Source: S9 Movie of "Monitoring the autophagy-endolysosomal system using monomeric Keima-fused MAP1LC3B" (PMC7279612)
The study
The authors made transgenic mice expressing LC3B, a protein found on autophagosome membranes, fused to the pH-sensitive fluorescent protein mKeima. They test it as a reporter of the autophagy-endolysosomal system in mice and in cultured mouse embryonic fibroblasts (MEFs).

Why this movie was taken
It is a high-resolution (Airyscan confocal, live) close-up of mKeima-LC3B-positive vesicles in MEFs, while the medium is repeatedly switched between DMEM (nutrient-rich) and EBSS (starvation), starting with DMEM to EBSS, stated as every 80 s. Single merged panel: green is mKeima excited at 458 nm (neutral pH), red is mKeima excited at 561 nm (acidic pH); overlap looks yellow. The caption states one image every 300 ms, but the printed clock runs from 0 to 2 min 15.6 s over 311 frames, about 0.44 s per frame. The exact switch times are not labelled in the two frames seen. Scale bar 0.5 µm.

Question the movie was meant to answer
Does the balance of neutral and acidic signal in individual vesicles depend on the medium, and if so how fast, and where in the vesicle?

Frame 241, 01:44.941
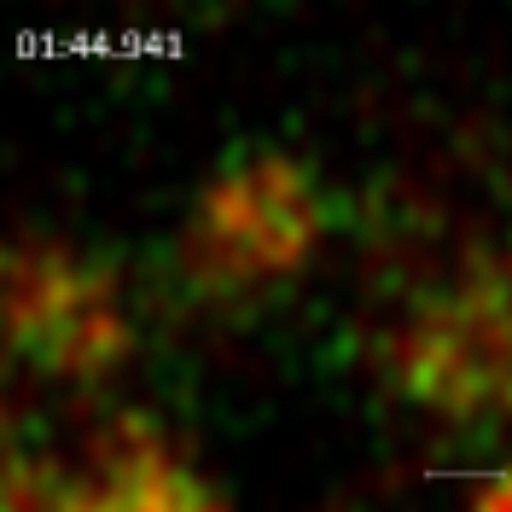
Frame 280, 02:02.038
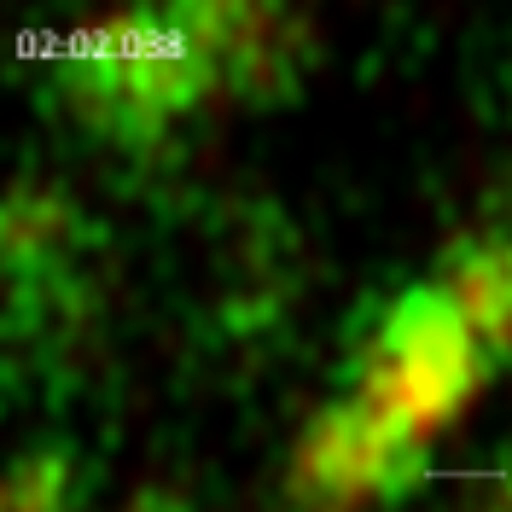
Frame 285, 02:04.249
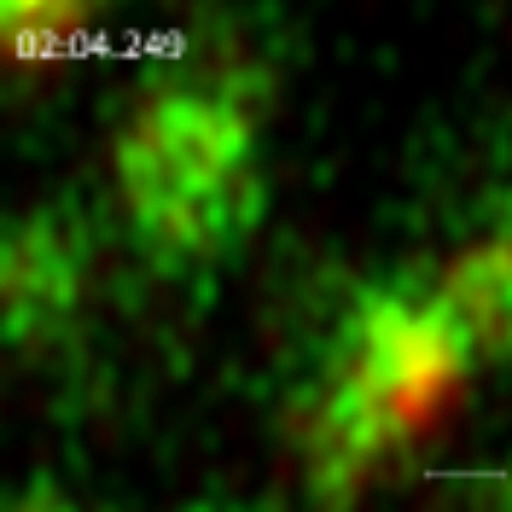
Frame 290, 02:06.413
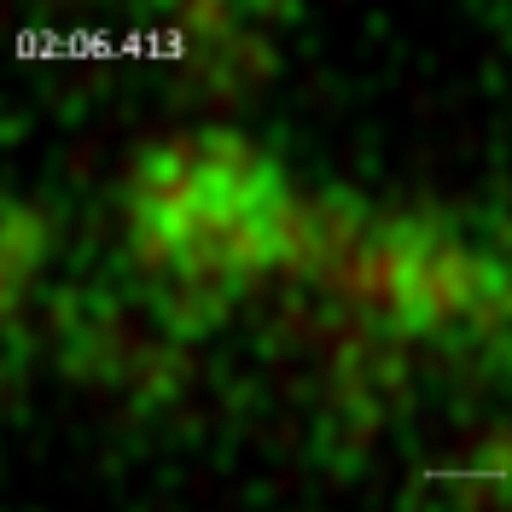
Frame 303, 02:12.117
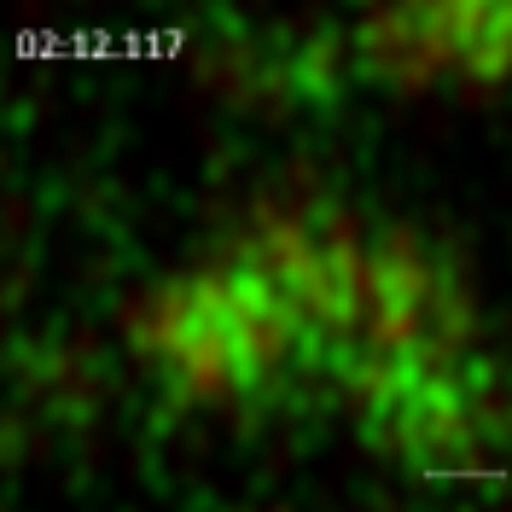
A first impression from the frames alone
LC3B compartments flip from acid-rich to neutral-leaning within about one second. Seen: the bodies at 112.0 s are acid-rich, and by 115.9 s every body in view is neutral-leaning. The notes put the step at 115.0-115.9 s, with the neutral-to-acidic ratio rising from about 0.55 to above 2 as the two signals move in opposite directions. Defocus should move both the same way. Established: building autophagosomes takes minutes and mTORC1 control of lysosomal pH is slow. Inference: mKeima-LC3B is reporting a fast ionic or pH effect of the medium, probably DMEM returning, and not autophagic flux. A short EBSS assay with this reporter could therefore mistake a medium effect for autophagy.

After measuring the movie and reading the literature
Medium switch resets the pH reporter within seconds
When rich medium replaces starvation medium, the pH-sensitive autophagy label in mouse cells switches from its acid to its neutral colour in about a second, and the source paper already prints this switch frame by frame and attributes it to the medium change.

What cannot be settled comes first. The movies contain no matched-pH media, autophagy-null cells, free mKeima or medium-arrival dye, so the cause of the switch is not shown.

The switch itself is real. In this one field, 0 of 4 segmented bodies are neutral-leaning at frame 264 (115.0 s), 2 of 6 at 265 and 4 of 4 at 266 (115.9 s); three bodies hold matching positions through all three frames. The field ratio rises from about 0.55-0.65 to 2.15 as the acidic signal falls and the neutral signal rises. Weak signal between bodies changes too, with no scan-line edge.

It follows the medium. The two lower-magnification exchange movies both show the two-way shift (S4, S7). Three controls do not show a comparable lasting one: DMEM only, DMEM to DMEM, and DMEM to EBSS with chloroquine throughout. They are not perfectly flat. Puncta dip to 0.89 and 0.80 of baseline during exchange in S1 and S16, and settle at 0.94 in both, so exchange adds a small disturbance.

The paper already reports this. Figure 8B prints these frames and marks the arrival of DMEM, with times exactly 60 s later than the movie clock. S4 Fig shows the same shift with LysoTracker. The text gives reversal within about 10 s without fusion. A reviewer raised the first reader's own worry about a medium-switch artefact, and the authors conceded they had no mechanism.

The first reader's interpretation is partly supported. DMEM returning is right, and flux is too slow to explain it. An ionic or weak-base cause is plausible: glutamine-made ammonium lifts LC3-vesicle pH in MEFs within a minute. In two movies diffuse and punctate signals also shift equally, 2.17 against 2.07 and 2.57 against 2.51.

Several results pull the other way. Chloroquine suppresses both components. Nuclear pixels were too dim and shifted less than their surroundings. LysoTracker rose in S7 after EBSS, which would fit real luminal acidification, though focus changed as well. The glutamine effect is slower than one second. Blur or unresolved vesicles could explain the diffuse result. The paper's claim of a stronger inner-side shift is neither confirmed nor refuted.

The useful remainder is a caution: short starvation readings with this reporter need matched media before they are taken as autophagy.

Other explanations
1. Nutrient signalling changes V-ATPase activity (authors' preferred hypothesis). For: CQ suppresses the response (Fig 9, S16). Against: one to two frames is very fast; CQ is a weak base, not a specific pump blocker; diffuse signal moves too. No pump inhibitor or amino-acid-only test exists. About 0.3.
2. Medium optics (phenol red, autofluorescence). For: dark areas change with the medium (S4 green 5.9, 4.4, 5.4). Against: shift survives background subtraction with red falling as green rises; same media types with CQ give a much smaller shift; fixed cells in EBSS do not shift. About 0.03.
3. Laser or detector change. Against: 2 of 2 repeats at exchange, graded frame 265, no lasting step in S1 or S8. No laser log available. About 0.02.
4. Focus jump with chromatic offset. For: exchange transiently dims images, and transient ratio dips occur in S1 and S16. Against: lasting shift in all brightness classes and in 2 of 2 exchanges. About 0.03.
5. Autophagic flux or vesicle fusion. Against: speed, field-wide synchrony, reversal. Not tested genetically. About 0.02.

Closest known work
Nearest: PMC7279612 (source, opened): same event, frames and direction; nothing is left as new in the observation itself.
PMC9819001 (opened): MEF pHluorin-mKate2-LC3 puncta de-acidify within 1 min of glutamine return; L929 lysosomes go from about 4.7 to 5.8 in 90 s via glutaminase-made ammonium. Same: MEFs, LC3 reporter, direction, fast medium component. Differs: lysosomal dyes, slower, mechanism tested, no mKeima.
PMC10068769 (opened in passages): buffer changes shift cytosolic pH (7.45 to 7.29) without lysosomal change in HEK293; steady state, no LC3.
PMC5954193, PMC4207750: search abstracts only, not opened.
Left beyond these: only the measurement that diffuse and punctate signal shift equally in 2 movies.

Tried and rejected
Scan-line edge and duplicate-frame tests for hardware or splice artefacts: negative. Per-body segmentation: confirms the step. Nuclear ratio in S4: about -1 to 6 grey levels after background subtraction, uninformative and not supportive. LysoTracker in S7: rises after EBSS, little change on DMEM return, confounded by focus and bleaching; authors say LysoTracker did not change. Literature searches found no other seconds-scale mKeima switch on medium exchange, within a limited open index. My earlier draft said S16 had no ratio change and cited S3 Fig to the wrong call; both are corrected.

